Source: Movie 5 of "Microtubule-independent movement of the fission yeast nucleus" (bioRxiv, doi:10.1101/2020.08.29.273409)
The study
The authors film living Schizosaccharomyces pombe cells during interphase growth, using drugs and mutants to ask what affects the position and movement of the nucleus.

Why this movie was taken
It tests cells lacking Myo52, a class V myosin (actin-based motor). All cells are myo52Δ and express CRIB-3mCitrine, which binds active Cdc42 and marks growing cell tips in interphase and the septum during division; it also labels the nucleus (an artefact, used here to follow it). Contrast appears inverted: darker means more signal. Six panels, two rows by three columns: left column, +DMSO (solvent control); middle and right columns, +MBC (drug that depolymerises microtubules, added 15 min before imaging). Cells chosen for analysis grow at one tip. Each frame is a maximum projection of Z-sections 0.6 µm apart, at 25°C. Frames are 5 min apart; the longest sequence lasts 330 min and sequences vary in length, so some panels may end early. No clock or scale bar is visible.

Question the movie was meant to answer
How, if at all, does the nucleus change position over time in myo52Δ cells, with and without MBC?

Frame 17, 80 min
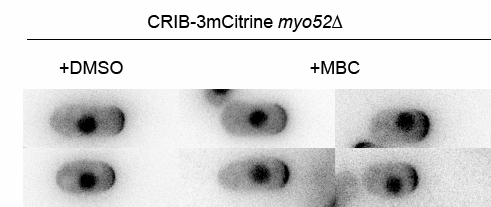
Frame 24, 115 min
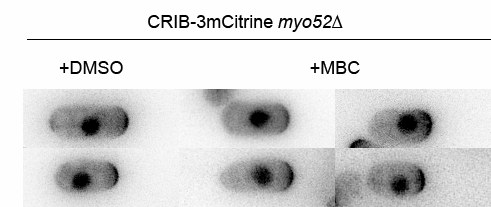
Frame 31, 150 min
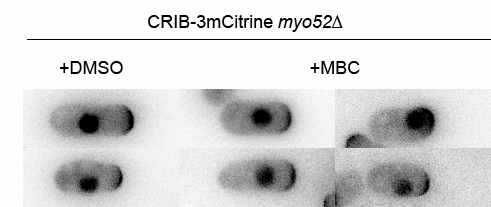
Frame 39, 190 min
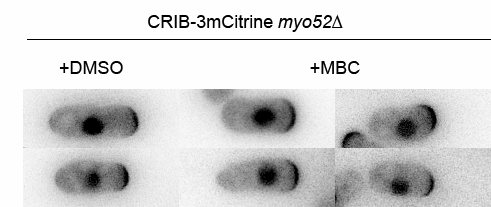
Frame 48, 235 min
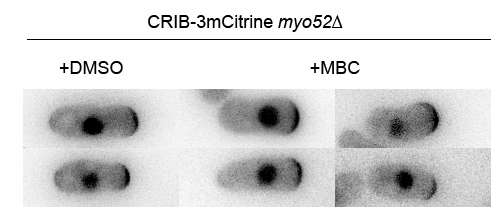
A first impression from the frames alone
The tip bends toward the side of the cell where the nucleus had been sitting. Seen: in the upper-right MBC cell the nucleus lies against one flank at about 75-110 min, and from about 120-140 min the CRIB cap moves to the corner on that same flank and the new growth tilts that way. In the lower-right cell the nucleus lies against the opposite flank from about 65 to 205 min, and that tip tilts toward that flank by about 190-250 min. In both cells the nuclear offset comes first and the signs match. Both DMSO nuclei also spend long periods against one side, yet their cells stay nearly straight. Known: microtubules deliver Tea1, which helps place growth. Inference: without microtubule landmarks, an off-axis nucleus might bias where the Cdc42 zone settles, by crowding, by directing vesicle or ER traffic, or through actin cables on one side. Causality would then run from nucleus to growth site, the reverse of the question the movie asks. Two matching cells could easily be chance, or a shared cable asymmetry could set both.

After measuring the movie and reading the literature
Two yeast tips bend toward nucleus, perhaps chance
In 2 of 4 drug-treated mutant yeast cells the growing tip bent toward the side where the nucleus had been lying, but among 11 usable cells from five strains with an off-centre nucleus only 3 bent toward it, 2 bent away and 6 hardly bent, so a steering role is not supported and chance is a sufficient explanation.

A fission yeast cell growing at one end carries a cap of active Cdc42 where new wall is laid. The first reader noticed that two myo52-delta cells without microtubules bent toward the flank where the nucleus had been lying, and suggested that the nucleus steers growth.

The tests that would decide this cannot be run here: a large sample of one genotype, sideways displacement of the nucleus, and actin imaging. What follows is a description plus a weak test of the relation.

The description holds in 2 of 2 nominated cells, 2 of the 4 myo52-delta MBC cells. In the upper-right cell the nucleus lies 4-5 px above the midline for most of the first 120 min, and the tip then rises by about 6 px (0.8 um). In the lower-right cell the nucleus leaves the midline at about 60-90 min, and the tip falls by about 5 px from about 120 min. Of the two middle cells, one does not bend and one is ambiguous. Both DMSO cells stay nearly straight despite long offsets; their panels freeze after 38 and 41 frames.

The relation does not generalise. Of 17 usable cells in five movies, 11 had an early offset of at least 1 px: 3 bent toward the nucleus, 2 away and 6 little. Without the nominated cells it is 1, 2 and 6 (cut-offs chosen afterwards). The clearest opposite case is the lower myoV-delta cell in MBC, whose nucleus stays low while its tip rises about 6 px. The other opposing cell, wild-type, is weak. Early offset does not predict tip change (Spearman -0.09 overall, 0.32 in MBC or centrifuged cells; neither significant).

Some results lean the other way. Sign agreement is 5 of 7 in MBC windows, the excluded upper myoV-delta cell matches, and no myo52-delta MBC cell clearly opposes. An effect confined to this genotype is therefore not excluded.

Chance is the simplest account, at about 60%. Two cells share the same relation half the time, and bending under weak microtubule guidance is known: microtubule mutants are often curved, and a model bends cells by letting the Cdc42 zone wander. Asymmetric actin cables could set both; the authors suspect transient cable changes in these cells, but this is untested. Rigid registration could rotate a cell, not bend it.

Fig. 4 prints the tilted cells without comment. Keyword searches of preprint and published text found only movement along the axis. A recalled 2007 study on growth zones near the nucleus could not be opened. The useful next step is a sign count in the 29 scored myo52-delta MBC cells.

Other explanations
1) Shared actin-cable asymmetry pulls the nucleus to one flank and feeds the cap there (about 20%, untested). For: authors attribute aberrant nuclear movement in these cells to transient cable changes and cite curled, bundled cables in myo52-delta. Against: myoV-delta lower bends the other way; no actin marker.
2) Nucleus steers the cap (about 8%, untested). For: order and sign in 2 of 4 myo52-delta MBC cells. Against: 2 opposing and 6 little-bent cells among 11 off-axis cells, though mostly of other genotypes and including 4 DMSO cells.
3) Neighbours, steric deflection or rigid-body registration (about 12%). For: neighbours lie against the old ends of both nominated cells; published Methods used StackReg rigid body. Against: rigid registration can rotate but not bend a cell, and the growing tips are free of contact.

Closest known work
Nearest opened: PMC3798282 (opened in passages), a model in which a wandering Cdc42 zone with broad microtubule landmarks gives bent cells; no lateral nuclear cue in the passages read. PMC8015250 (opened in passages): published source; the nucleus follows the growing tip along the axis. PMC6080602 (opened in passages): mutations affecting microtubules often give curved cells, landmark mutants bent or branched. PMC11602027 (opened in passages): growth poles chosen without microtubules or Tea1; no nuclear offset in the passages read. PMC6829894 (opened, no match to the terms). PMC4161360 (search listing only): inheritance of curvature. Recalled, not opened and not returned by searches: Castagnetti, Novak and Nurse 2007, new growth zones near the nucleus without microtubules; a lead only. What is left as new: the sign match between lateral nuclear offset and later bend in 2 of 4 cells, which is not established as a relation.

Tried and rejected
Gradient outlines latched onto the nucleus edge, and a tighter threshold notched the outlines; both discarded because their overlays are visibly wrong, not because of their values. Left out of the pooled test: wild-type MBC lower, myoV-delta upper, two for3-delta cells and the centrifuged non-tip cell (neighbours or blank corners spoil the outline). Of these, myoV-delta upper supports the first reader's sign. Wild-type MBC upper is weak counter-evidence: +3.8 px by axis fit, only +0.7 px by image frame, with a late neighbour below; without it the toward/away count is 3 to 1. The measure does detect bends visible by eye in both nominated cells and myoV-delta lower.

